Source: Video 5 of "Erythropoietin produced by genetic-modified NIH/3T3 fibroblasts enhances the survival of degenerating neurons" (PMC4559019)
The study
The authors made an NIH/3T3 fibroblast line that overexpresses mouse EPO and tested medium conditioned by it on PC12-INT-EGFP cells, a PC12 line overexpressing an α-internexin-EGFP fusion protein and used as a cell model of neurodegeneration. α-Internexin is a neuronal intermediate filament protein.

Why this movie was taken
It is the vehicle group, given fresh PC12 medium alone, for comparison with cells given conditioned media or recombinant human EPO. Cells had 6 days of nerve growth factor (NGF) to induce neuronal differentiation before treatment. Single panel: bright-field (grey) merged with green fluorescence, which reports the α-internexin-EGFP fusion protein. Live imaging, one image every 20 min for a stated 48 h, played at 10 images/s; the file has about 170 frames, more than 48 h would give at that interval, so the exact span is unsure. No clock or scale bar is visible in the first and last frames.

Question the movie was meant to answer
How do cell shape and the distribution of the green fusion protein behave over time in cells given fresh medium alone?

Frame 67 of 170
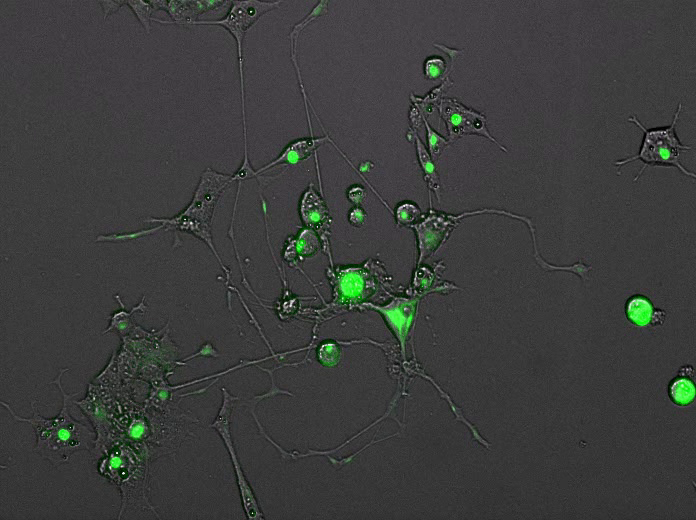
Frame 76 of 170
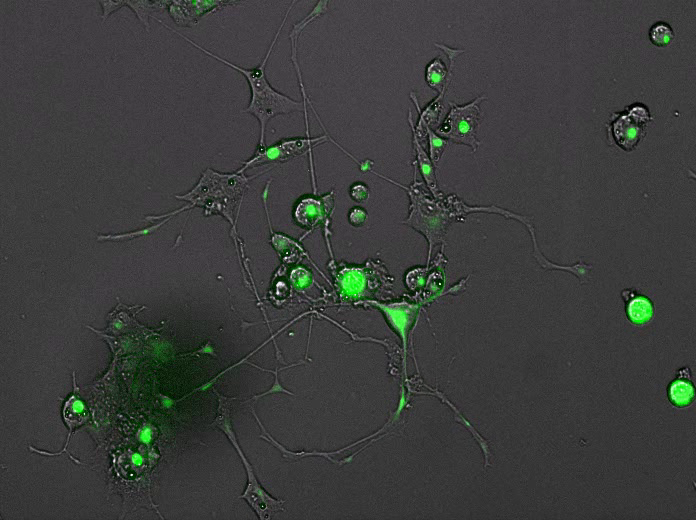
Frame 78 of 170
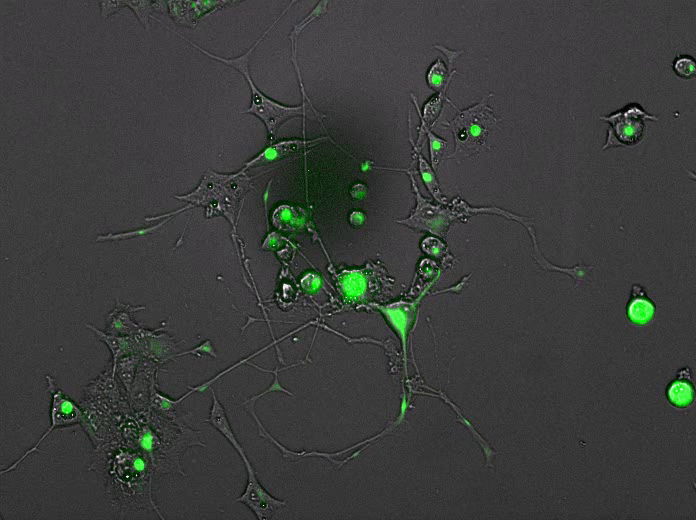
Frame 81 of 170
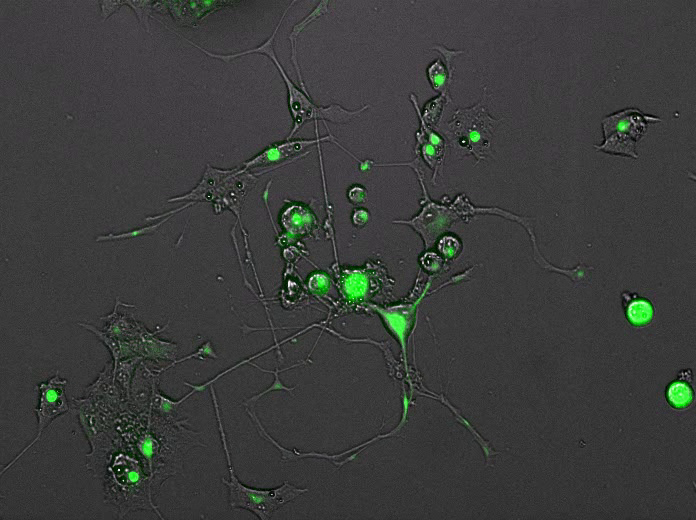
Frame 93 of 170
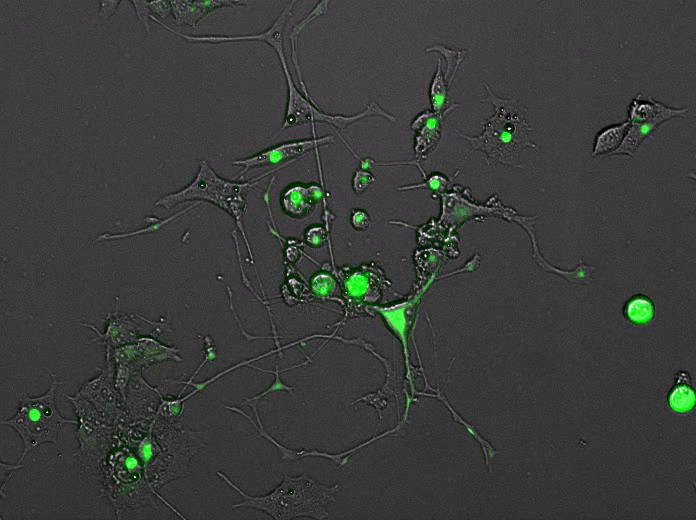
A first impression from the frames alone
A compact α-internexin mass goes whole to one side of a probable division. Seen: the polygonal cell rounds, blebs and becomes two bodies; the mass stays compact in one while the other has none visible. Later two broad cells stand apart and only one has a bright mass. Established: aggresomes can pass to one daughter in other mammalian cells. Inference: the same may apply to a neuronal intermediate filament inclusion, leaving a cleared daughter. A third body in between leaves the lineage uncertain.

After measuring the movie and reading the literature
One daughter cell inherits nearly all the clump
In one cell followed in this movie, an apparent division left a bright clump of filament protein almost entirely in one daughter, and the cell taken to be its sister showed no visible green in any later frame that was measured.

Missing tests first. There is no nuclear or centrosome marker, imaging is saturated, frames are about 20 minutes apart, and only one division of this kind could be followed. The cause of the unequal outcome is untested.

What is seen is one cell. A nearly isolated polygonal cell at the right of the vehicle movie carries one compact green mass for more than 60 frames. It retracts at frame 67, becomes a sphere at 68 and at 69 is two blebbing bodies; the mass then sits in one. No neighbour was close enough to supply the second body. Rounding, splitting and respreading are the usual look of mitosis and cytokinesis (established knowledge), so I infer a division.

The sister body averaged 0 to -1.4 at frames 70-72, against 67 to 91 in the loaded body. Mass signal was 14.9k at frame 67, 15.2k at 70 and 17.4k at 72, so there was no large loss, although saturation forbids exact accounting. Against 'whole': a small fleck at frame 69, a dim speck in a lobe at 90-93, a dip to 7.5k at 87 and a fall to about 8k by 140-168.

The first reader's third body is best read as a thick lobe of the loaded daughter: it holds the vacuoles, and is no longer distinct at 114, when they lie in the loaded cell. Frames 160-170 show two cells, one with mass and droplets, one clear. The clear cell reads zero in 6 of 6 frames sampled from 120 to 170. Because the bodies overlap at 73-84, its identity across that gap is inferred.

A count speaks against any rule. Of two divisions I could assess, one was unequal; in the other, in Video S3, both daughters were green (6.1k and 9.6k). There the green was still concentrated at frames 99-101 and spread only at rounding, so concentrated green does not always go to one side. A single object that does not disperse must end in one daughter, so this event shows no polarity or clearing mechanism.

The source text and legends I read treat aggregation, disaggregation and death; I found nothing on division or inheritance. No figure image could be displayed after the picture limit. The principle is known: aggresome-bearing cells divide and one daughter inherits the aggresome (PMC1750924), and EGFP-tagged GFAP can be inherited unequally (PMC4783030). Only the protein and cell type are new, in one event.

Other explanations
1) No division, a second cell attached: about 4%. Against: the field is empty through f68 and two bodies appear together at f69; the round cell at top right at f75-78 appears after the split and leaves at the right. 2) Blebbing or death with a shed fragment: about 3%. Against: two spread cells persist to f170. 3) Tripolar division or a third cell: about 8%. For: three lobes at f85-113, green in two. Against: lobe not separate by f114, its vacuoles then in the loaded cell; two cells at the end. 4) Display threshold hides protein in the sister: not excluded for dim diffuse protein, excluded for a comparable mass. 5) Active centrosome- or vimentin-guided partition rather than chance: untestable here.

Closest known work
PMC1750924 (Rujano 2006; passages opened) is nearest: time-lapse of O23 and HEK293 cells with fluorescent huntingtin aggresomes; they divide and one daughter inherits the aggresome. Same event; there with centrosome evidence and many divisions. PMC4783030 (passages opened): time-lapse with H2B-mCherry, EGFP-tagged GFAP inherited symmetrically or asymmetrically in glioma cells; same protein class and readout; the passages read did not describe a compact inclusion. It cites Ogrodnik 2014 PNAS (not opened) on JUNQ inclusions and vimentin. PMC7658978 (abstract only): vimentin and asymmetric partitioning of aggregates. PMC3428284 (passages opened): PC12-INT-EGFP line; nothing found on division. PMC3282651 (abstract only). Left as new: only the protein and cell type, in 1 event.

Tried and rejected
Checked repeated frames, saturation and signal loss. An automatic detector of brief dark-halo rounding recovers the target (f71; 648,104), but most hits are motile or blebbing cells, so no division rate is claimed. Other possible divisions in the main movie (f44 pair; f93-94 near 440,228) were too crowded to assign lineage; they are not counted. Close-ups of these and of the S3 division were refused by the picture limit, so S3 rests on small strips plus intensities. Third body as a separate cell: rejected because it ceases to be distinct at f114. Dropped from the first draft: that S3 green was already dispersed before mitosis.

